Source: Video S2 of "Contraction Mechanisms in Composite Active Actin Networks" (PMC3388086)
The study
The authors rebuild actin networks outside cells from purified proteins (actin and myosin-II from rabbit skeletal muscle) and ask how the type of actin crosslinking protein, polar (fascin) or apolar (cortexillin-I), affects the behaviour of the network at different length scales.

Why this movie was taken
It is the condition with no crosslinking protein, for comparison with droplets that contain one. A 1.5 µL droplet of 10 µM actin and 0.1 µM myosin-II, with ATP and an ATP regeneration system, sits in dodecane oil. No cells are present. Actin filaments are labelled with Alexa Fluor 488-phalloidin, so grey-level brightness reports filamentous actin; myosin is not labelled. Single panel, widefield fluorescence, 10x objective; the methods give frames at 1.19 s. The movie opens with a title card. A clock is printed at top left, reading 09:53 in the last frame (probably min:s). Scale bar 500 µm.

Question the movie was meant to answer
How is the labelled actin distributed across the droplet when myosin-II is present without any crosslinker, and does this distribution or the area it covers change over time?

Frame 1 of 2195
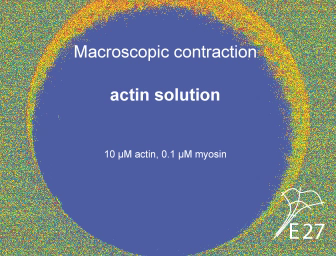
The system is a stripped-down contractile machine with no cell around it: actin filaments and muscle myosin-II in a water droplet under oil, supplied with regenerated ATP. Myosin-II assembles into bipolar filaments whose heads, at both ends, bind actin and step toward the barbed ends, so one motor filament can slide two actin filaments past each other. Skeletal myosin heads spend most of each ATP cycle detached, and the motor is scarce here, about one per hundred actins. In other reconstituted networks, such sliding gathers material over long distances only if filaments are connected well enough to pass tension on; crosslinkers such as fascin or cortexillin normally provide that connection. This droplet lacks them, so it tests whether motors alone can pull the actin together. If they cannot, the filaments should probably stay spread through the droplet while sliding locally, below what a 10x objective resolves. Because phalloidin marks and stabilises filaments, changes in its signal should mainly report where filamentous actin goes.

The actin's starting state cannot be read yet: this frame is a title card naming an actin solution with 10 µM actin and 0.1 µM myosin. The round outline behind the text suggests a droplet, but its processed rendering is no measure of actin distribution.

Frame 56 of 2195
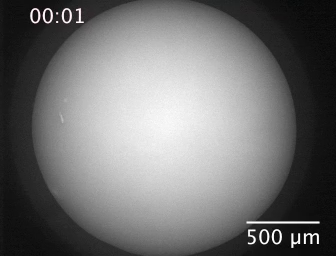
The filamentous actin starts out spread through the whole droplet, with no sign at clock 00:01 that myosin has gathered it. Phalloidin signal reaches the oil boundary wherever that boundary is in view (two opposite margins are just clipped by the field), leaving no cleared rim, and its smooth interior shows no foci or coarse bundles. The gentle fall in brightness from centre to edge fits a droplet that is thickest in the middle, since widefield sums light through its depth, so it need not mean that actin is concentrated there.

At 10 µM, actin filaments in other work form an entangled mesh with submicrometre gaps, far too fine to resolve here. Myosin-II is probably already sliding filaments within that mesh, but entanglements without crosslinks let filaments slip past one another, so little tension should carry across this roughly 1.8 mm droplet. A short bright streak near one edge may be a stray actin bundle or aggregate; one frame cannot show whether motors made it. This is the baseline for judging any contraction.

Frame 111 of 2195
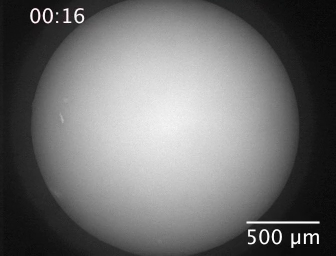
Myosin-II has not visibly gathered the actin by 00:16. The phalloidin signal stays smooth, without foci or bundles, and still reaches the oil boundary with no cleared rim. In other assays, unloaded skeletal myosin slides filaments at micrometres per second, so the motors have probably had time for much local sliding. In a connected network those small displacements would add up along the chain. Here filaments probably slip past each other, so the displacements cancel out.

The one measurable change runs opposite to contraction: the actin-filled disc widens by about 20–25 µm, a little over 1% in diameter and 2–3% in area, mostly on one side, and actin keeps up with the moving edge. The droplet is probably settling or spreading under the oil and carrying its actin along. The centre dims by about 3% while the margin does not, as expected if the droplet is becoming flatter, so this need not mean filament loss. The bright streak stays nearly in place, so no strong flow is drawing it inward.

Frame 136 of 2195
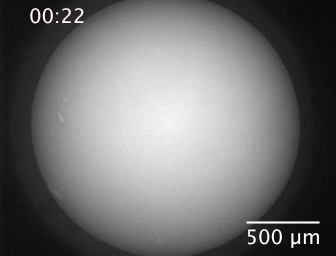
The actin shows no large-scale contraction by 00:22. Phalloidin-labelled filaments still form a smooth field reaching the oil boundary, with no foci or cleared rim. The droplet is still spreading, by about 6 µm in these 6–7 s, which is only a little slower than before, and its actin keeps filling it to the edge. Myosin is probably still sliding filaments locally, but without crosslinks that motion does not pull the whole population inward.

The bright streak, probably an actin bundle or aggregate, tilts slightly and shifts by only about 5 µm, toward the nearby edge rather than the centre. The outward spreading, or slow fluid flow in the droplet, could turn and carry it this way. A local motor pull is possible too, but one object cannot separate these.

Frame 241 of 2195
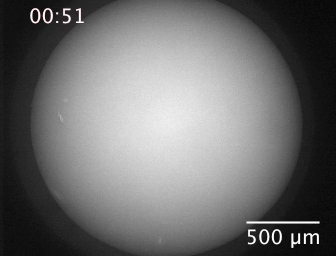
By 00:51 myosin-II has still not drawn the filamentous actin together. The phalloidin signal remains smooth, without foci, bundles or a cleared rim, and it still reaches the oil boundary.

The actin-filled disc keeps widening, by nearly 20 µm (about 1% in diameter, 2% in area) in 29 s, roughly half the rate at the start. A slowing outward creep fits a droplet relaxing toward its resting shape under the oil, with actin passively following. Any inward pull by the motors is too weak or too local to reverse it.

The bright streak stays within a few micrometres of its earlier place, so its earlier shift did not become sustained transport. It looks thinner and crisper, and a faint speck near another edge is now clearer in the same spot. Both probably came into better focus as the droplet settled, though local actin compaction cannot be excluded.

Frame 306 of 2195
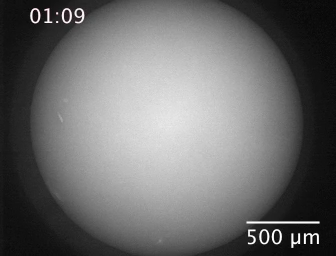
The filamentous actin stays evenly dispersed through 01:09, with myosin-II producing no visible gathering. The phalloidin signal still has no foci, bundles or cleared rim, and the droplet's centre does not brighten at the expense of its edge, as inward transport would require.

In other entangled actin solutions without crosslinks, ATP-driven myosin speeds up filament sliding and makes the solution more fluid. The motors here may likewise be helping filaments slip free of one another rather than building tension, though this resolution cannot show it.

The actin-filled area widens by at most about 5 µm in 18 s, near the measurement limit, so the droplet's spreading seems to be running down. The centre looks slightly dimmer, which could reflect bleaching or lamp variation and is too small to indicate actin loss. The streak and the specks near the edge hold their positions, so no sustained flow is carrying them inward.

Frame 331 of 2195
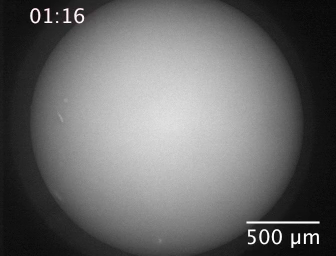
The filamentous actin did not visibly redistribute between 01:09 and 01:16: phalloidin signal still fills the droplet to the oil boundary, with no foci, bundles or cleared rim. The actin-filled area is the same size within a few micrometres, and the streak and specks near the edge keep their places, so neither spreading nor inward flow is detectable over these 7 s. The whole droplet dims by about 3%, centre and margin nearly together. Actin leaving one region for another would change their ratio, so bleaching or a change in illumination is more likely.

One probable reason the motors do not substitute for the missing crosslinker is the regenerated ATP. In other actin–myosin solutions, heads that run out of ATP lock onto actin in rigor and hold filaments together, which can let the remaining active motors contract the network. Here ATP should keep releasing the heads quickly, leaving few lasting links to carry tension.

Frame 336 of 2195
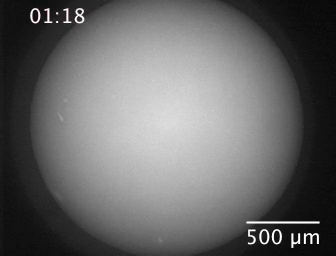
The filamentous actin did not visibly move between 01:16 and 01:18. Phalloidin signal still fills the droplet smoothly to the oil boundary, with no foci or cleared rim. The actin-filled area keeps its size, and the streak and specks near the edge stay within a few micrometres of their places. The droplet dims by about 2% in these 2 s, centre and margin alike, which fits a change in illumination and does not report actin moving.

Two seconds is too short to exclude slow contraction, but it does argue against fast, coordinated transport. In a connected network, local shortening adds up with distance, so actin near the edge should move inward fastest, and the marks near the edge show no such motion. Myosin-II could still be sliding individual filaments, because swapping places within a uniformly labelled mesh would leave the phalloidin signal unchanged.

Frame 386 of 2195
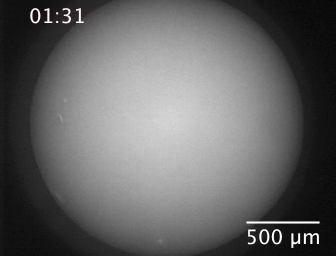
Myosin-II still produces no net gathering of the filamentous actin by 01:31. Phalloidin signal stays smooth to the oil boundary, with no foci or cleared rim, and the actin-filled area keeps its size within a few micrometres over these 13 s. The centre dims slightly without any other region brightening, so bleaching or lamp drift is more likely than actin moving elsewhere.

The bright streak, probably an actin bundle or aggregate, looks slightly kinked where it was straighter before, while staying within a few micrometres of its place. If the kink is real, local forces may be flexing it, from motors on neighbouring filaments or from slow fluid motion; a small tilt or focus change could look the same. Bending without travel would fit forces that act locally but do not add up across the droplet. Crosslinked networks elsewhere can take minutes to contract, so a slow, late response is not yet excluded.

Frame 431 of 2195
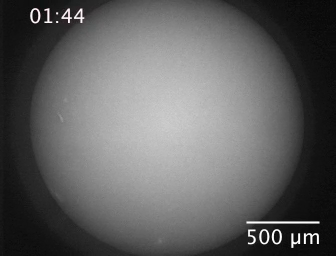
The filamentous actin remains spread through the droplet at 01:44, so myosin-II has still produced no visible gathering. Phalloidin signal is smooth out to the oil boundary, and the actin-filled area keeps its size within a few micrometres over these 13 s. The centre dims slightly more while no other region brightens, which fits bleaching or lamp drift better than actin moving elsewhere.

This evenness is unlikely to hide contraction that diffusion then repairs. Micrometre-long filaments in entangled solutions elsewhere creep so slowly that refilling a gap 100 µm wide would probably take hours. Large cleared patches should therefore have persisted if motors had made them.

The bright streak looks straighter again without leaving its place, so the kink I noted at 01:31 was not lasting and is weak evidence for local forces bending it. The specks near the edge also stay put, showing no sustained inward flow.

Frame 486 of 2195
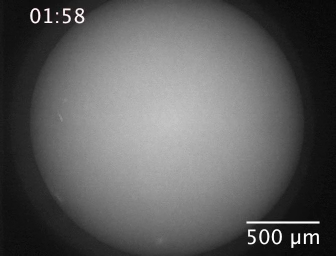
The filamentous actin stays dispersed through 01:58, so nearly two minutes of myosin-II activity has not visibly compacted it. Phalloidin signal remains smooth to the oil boundary, with no foci or cleared rim, and the actin-filled area keeps its size within a few micrometres over these 14 s.

The actin signal dims slightly across much of the droplet without concentrating anywhere. Fluorophore bleaching or lamp drift explains this more simply than filament loss, because phalloidin slows depolymerisation.

The bright streak and a nearby speck become fainter while holding their places, and the speck near another edge looks more smeared. These probable bundles or aggregates may be tilting or leaving focus as well as bleaching. Myosin can fragment and loosen actin bundles in other reconstituted systems, but fading alone cannot show that here. Their fixed positions again argue against sustained inward transport, though not against slow contraction later.

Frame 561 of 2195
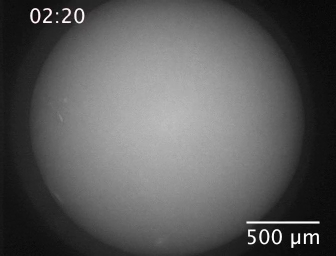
The filamentous actin stays dispersed from 01:58 to 02:20, with myosin-II producing no visible gathering. Phalloidin signal still grades smoothly out to the oil boundary, without foci or a cleared rim, and the actin-filled area does not shrink; any widening is only a few micrometres, near the measurement limit. The centre again dims slightly without any other region brightening, which fits bleaching or lamp drift.

The speck beside the bright streak is distinct again in the same place, and the streak is at least as clear as before. Their fading at 01:58 was therefore probably a focus or brightness fluctuation, not motors breaking up bundles.

Sliding alone has no built-in inward direction: a motor filament can draw two opposed actin filaments together or push them apart, depending on where along them it binds. Without crosslinks to resist pushing and transmit pulling, the two probably nearly balance here, though single filaments are not resolved.

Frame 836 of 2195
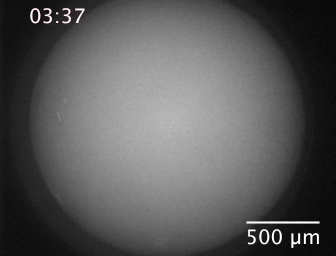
The filamentous actin stays dispersed from 02:20 to 03:37, so another 77 s of myosin-II activity produces no droplet-wide gathering. Phalloidin signal still reaches the oil boundary without foci or a cleared rim, and the actin-filled area keeps its size within about 5 µm. The overall dimming levels off in this interval. Toward its end the interior may be acquiring a very fine, shallow unevenness of about 1%, barely above the noise, so it cannot yet be read as local clustering.

The bright streak, probably an actin bundle or aggregate, creeps roughly 15 µm toward the nearby edge, away from the centre, while the speck about 120 µm from it barely moves. If both lie at similar depth, the material between them is yielding rather than moving as one connected sheet, as expected of entangled filaments that can slip. Slow flow, a local motor push or a slight tilt could each produce so small a shift, but none of them amounts to contraction.

The speck near another edge comes and goes and is hardly visible at 03:37. It is probably drifting through focus, so its fading is not evidence that motors dismantled it.

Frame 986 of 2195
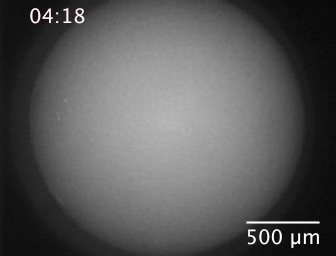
From 03:37 to 04:18 the filamentous actin begins to become uneven on a small scale while staying spread through the droplet. Phalloidin signal still reaches the oil boundary without a cleared rim, and the actin-filled area keeps its size within about 5 µm. Inside it, a faint, fine mottling now covers the field, with darker patches about 25 µm wide and only 1–2% dimmer than their surroundings.

Myosin-II is probably drawing neighbouring filaments slightly together, although focus or material at a surface could also add texture. Motor number may explain why nothing larger happens. If each myosin filament holds roughly 200 molecules and actin filaments average about 5 µm, typical values from other preparations, there would be only about one motor filament per ten actin filaments. A percolation model predicts that motors and linkers too sparse to connect a network give local fluctuations without contraction (PMC9119625).

The bright streak creeps only about 4 µm further toward the nearby edge, more slowly than before, and the neighbouring speck holds its place. Neither moves toward the centre, as contraction would require.

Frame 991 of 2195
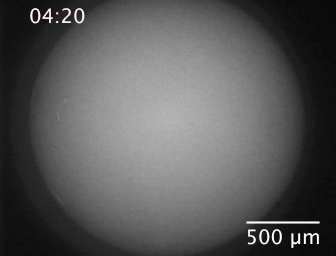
The filamentous actin did not visibly change between 04:18 and 04:20. Phalloidin signal still reaches the oil boundary with no cleared rim, and the actin-filled area keeps its size. The faint mottling recurs in largely the same pattern in both frames, beneath some frame-to-frame noise, so at least part of it is a real, standing unevenness rather than flicker.

The bright streak and neighbouring speck again hold their places within a few micrometres. Two seconds says little alone, but both also moved less than about 5 µm over the preceding 41 s, a net speed near or below 0.1 µm/s. Unloaded skeletal myosin slides filaments at several micrometres per second in other assays, so steady one-way hauling at that speed would have carried these objects over 100 µm. The motors are probably either pulling in directions that cancel, or gripping such large objects too weakly to drag them through the entangled filaments; myosin is unlabelled, so the movie cannot separate these.

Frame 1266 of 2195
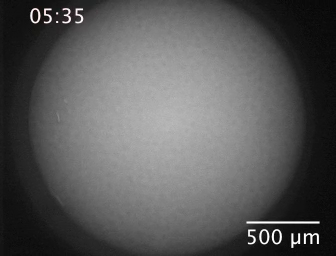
The filamentous actin becomes more uneven on a small scale from 04:20 to 05:35, while staying dispersed across the droplet as a whole. The phalloidin signal still reaches the oil boundary with no cleared rim, and the actin-filled area does not shrink. The interior mottling deepens steadily: patches about 25–30 µm wide and roughly 70 µm apart now lie about 2% below their surroundings, and they keep their places as they darken.

The patches are probably places thinned as myosin-II draws filaments into slightly denser neighbourhoods around them. Sparse motor links and entanglements could carry tension over tens of micrometres without joining the whole droplet. Because widefield sums the full depth of the droplet, the local difference in actin density may be larger than 2%. The movie does not show myosin, so slow bundling without motors, or texture building up at the oil or glass surface, remains possible. The bright streak and neighbouring speck hold their places, so any compaction stays local.

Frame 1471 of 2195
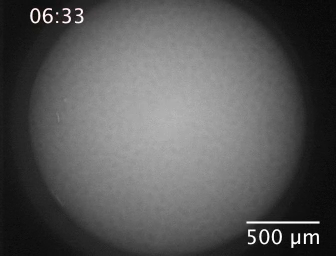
Small-scale unevenness in the filamentous actin keeps growing from 05:35 to 06:33, without becoming contraction of the droplet. The darker patches inside the droplet deepen to a little over 2% below their surroundings, and most keep their positions throughout this minute. At the same time the pattern slowly coarsens, as neighbouring patches join or drop out and the spacing widens.

That behaviour suits matter being moved slowly over tens of micrometres. Micrometre-long entangled filaments diffuse so slowly that a patch this wide, once thinned, should persist, and further local pulling by myosin-II would deepen it. Motors are the probable cause but are not seen here, and the movie has no motor-free droplet for comparison.

At the droplet scale, phalloidin signal still reaches the oil boundary with no cleared rim, and the actin-filled area keeps its size within about 5 µm. The bright streak looks slightly bowed, as it has before, but it and the neighbouring speck hold their places, so no steady inward pull is acting on them.

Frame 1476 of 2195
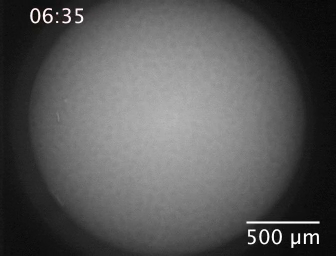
The filamentous actin did not visibly change between 06:33 and 06:35. Phalloidin signal still fills the droplet to the oil boundary with no cleared rim, the actin-filled area keeps its size, and the bright streak and neighbouring speck hold their places.

The mottled pattern also holds: the same darker patches lie in the same places after 2 s. This fits differences in filament density that change over minutes, and it argues against patches being rapidly remade by motors. To redraw patches 20–30 µm wide within 2 s, filaments would have to move together at roughly 10 µm/s, faster than the several micrometres per second that skeletal myosin typically reaches without load in other assays, and here they would also have to push through entangled neighbours. Myosin-II may still be sliding individual filaments quickly within the mesh, below this resolution, while the net movement of actin stays slow.

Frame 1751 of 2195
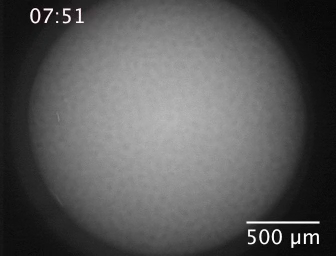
The filamentous actin continues to become more coarsely uneven from 06:35 to 07:51, but nearly eight minutes with myosin-II produce no droplet-wide gathering. The standing patches deepen to about 2.5% below their surroundings and their spacing widens toward 80 µm, while brighter actin forms a loose mesh between them. Phalloidin signal still reaches the oil boundary with no cleared rim, and the actin-filled area keeps its size within about 5 µm. The bright streak holds its place; the neighbouring speck fades, as it has before, so this is not evidence of disassembly.

Local clustering that never joins up is what motor links below the connectivity threshold should give. The continued absence of contraction also bears on fuel. If ATP were running out, rigor heads should begin crosslinking filaments, and in other actin–myosin solutions this can trigger late contraction. The regeneration system is therefore probably still keeping heads cycling. Alternatively, too few motors are present for even rigor links to connect the network, or a slow fall in ATP contributes to the coarsening; without an ATP readout, the movie cannot separate these.

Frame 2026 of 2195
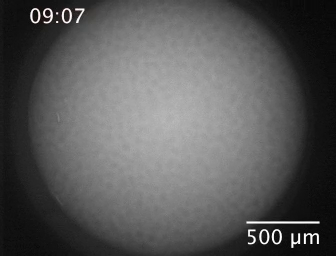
Myosin-II still produces no droplet-wide contraction from 07:51 to 09:07, while the actin's small-scale unevenness deepens further. Phalloidin-labelled actin reaches the oil boundary with no cleared rim, and the area it fills keeps its size within about 5 µm. The bright streak holds its place, and the neighbouring speck shows again at several moments, so its earlier fading was not the actin coming apart.

Most of the dark patches across the interior, each roughly 30 µm wide, keep their places over these 76 s and become slightly deeper, now nearly 3% below their surroundings. A fixed mark in the optics or camera would not have been absent at the start and then darkened over minutes, so thinner actin is the better reading. Local motor pulling is the probable cause, with slow diffusion of entangled filaments keeping the patches open; a surface texture cannot be excluded. The growth is slowing and does not spread into inward flow, as expected if motors lack crosslinks to carry tension onward.

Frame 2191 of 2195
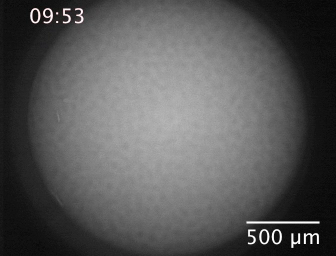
The filamentous actin ends the recording, at 09:53, spread through the whole droplet but no longer smooth. Since 09:07 the phalloidin signal still reaches the oil boundary with no cleared rim, and the actin-filled area keeps its size within about 5 µm. Over the whole movie that area has only widened, by about 4% in diameter (7–8% in area), roughly 70% of it by 01:09 and probably as the droplet settled.

Across the interior, standing darker patches about 30 µm wide and 80–90 µm apart lie about 3% below their surroundings, separated by slightly denser actin. They hold their places and deepen only slightly more. The streak holds its place, while the speck beside it now looks elongated, perhaps a bundle tilting into focus.

Motors alone therefore do not gather the actin across the droplet within ten minutes, probably because uncrosslinked filaments slip and local pulls cancel beyond tens of micrometres. They probably do make the actin unevenly clustered at that shorter scale. Because myosin activity is not seen directly, a motor-free droplet is needed to show that motors cause the patches.

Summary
Muscle myosin-II assembles into bipolar filaments that bind actin and, fuelled by regenerated ATP, can slide actin filaments past one another. Pulling material together over long distances also requires connections that carry tension, and this droplet contains no crosslinker to provide them. At 00:01 phalloidin-labelled actin filled the droplet smoothly to the oil boundary. At 09:53 it still reached that boundary, without dense foci or a cleared rim, but its interior had become mottled.

The actin-filled disc widened by about 4% in diameter (7–8% in area), roughly 70% of it by 01:09. Droplet settling is the likely cause, since the centre dimmed relative to the margin as a flattening droplet would. After the first minute, centre and margin dimmed nearly together until about 02:40 and then levelled off, which fits bleaching or lamp change rather than actin moving. From about 03:40, darker patches appeared throughout the interior. They kept their places, deepened to about 3% below their surroundings and coarsened to about 30 µm wide and 80–90 µm apart. Motors probably clustered filaments locally, while slippage stopped those pulls from adding up.

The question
With myosin-II but no crosslinker, filamentous actin stays spread through the whole droplet, and its area does not shrink over about ten minutes; it widens by a few percent. Its distribution does change at small scale: smooth until about 03:30, then increasingly mottled through 04:18, 05:35, 07:51 and 09:53. The movie answers clearly at the droplet scale. It does not show why contraction is absent, nor that motors make the patches. In the study's companion droplets with the same actin and myosin concentrations, cortexillin-I or fascin lets the actin pull away from the oil boundary by 01:36, so the missing crosslinker is the likely reason. A percolation model likewise predicts only local fluctuations when motors and linkers are too sparse to connect the network (PMC9119625).

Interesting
First, the patch pattern grows slowly and stays put. Confidence is high that it is real and not noise or a fixed optical mark, because it persists, deepens and was absent at the start. Confidence is only moderate that motors cause it; bundling without motors or a surface texture could look similar. The fascin droplet also becomes mottled, by 00:30, and then contracts, so this droplet may be showing a similar early step, much slower and stalled. Confocal imaging, labelled myosin and a myosin-free or blebbistatin-treated droplet would test this.

Second, the bright streak, probably a bundle or aggregate, moved about 20 µm toward the nearby edge between 01:09 and 05:35, mostly between 02:20 and 03:37, and became more upright, while its neighbouring speck barely moved. The material may yield locally instead of moving as one sheet. Confidence is high for the shift and low for the cause. Tracer beads at known depths, with and without blebbistatin, would test flow against motor force.

Third, a short, thin line lies at the oil boundary. It is faint at 00:51 and sharper by 04:18 and later. Actin may be bundling or adsorbing there, but focus could explain it (low confidence). Confocal imaging with different surfactants would test this.

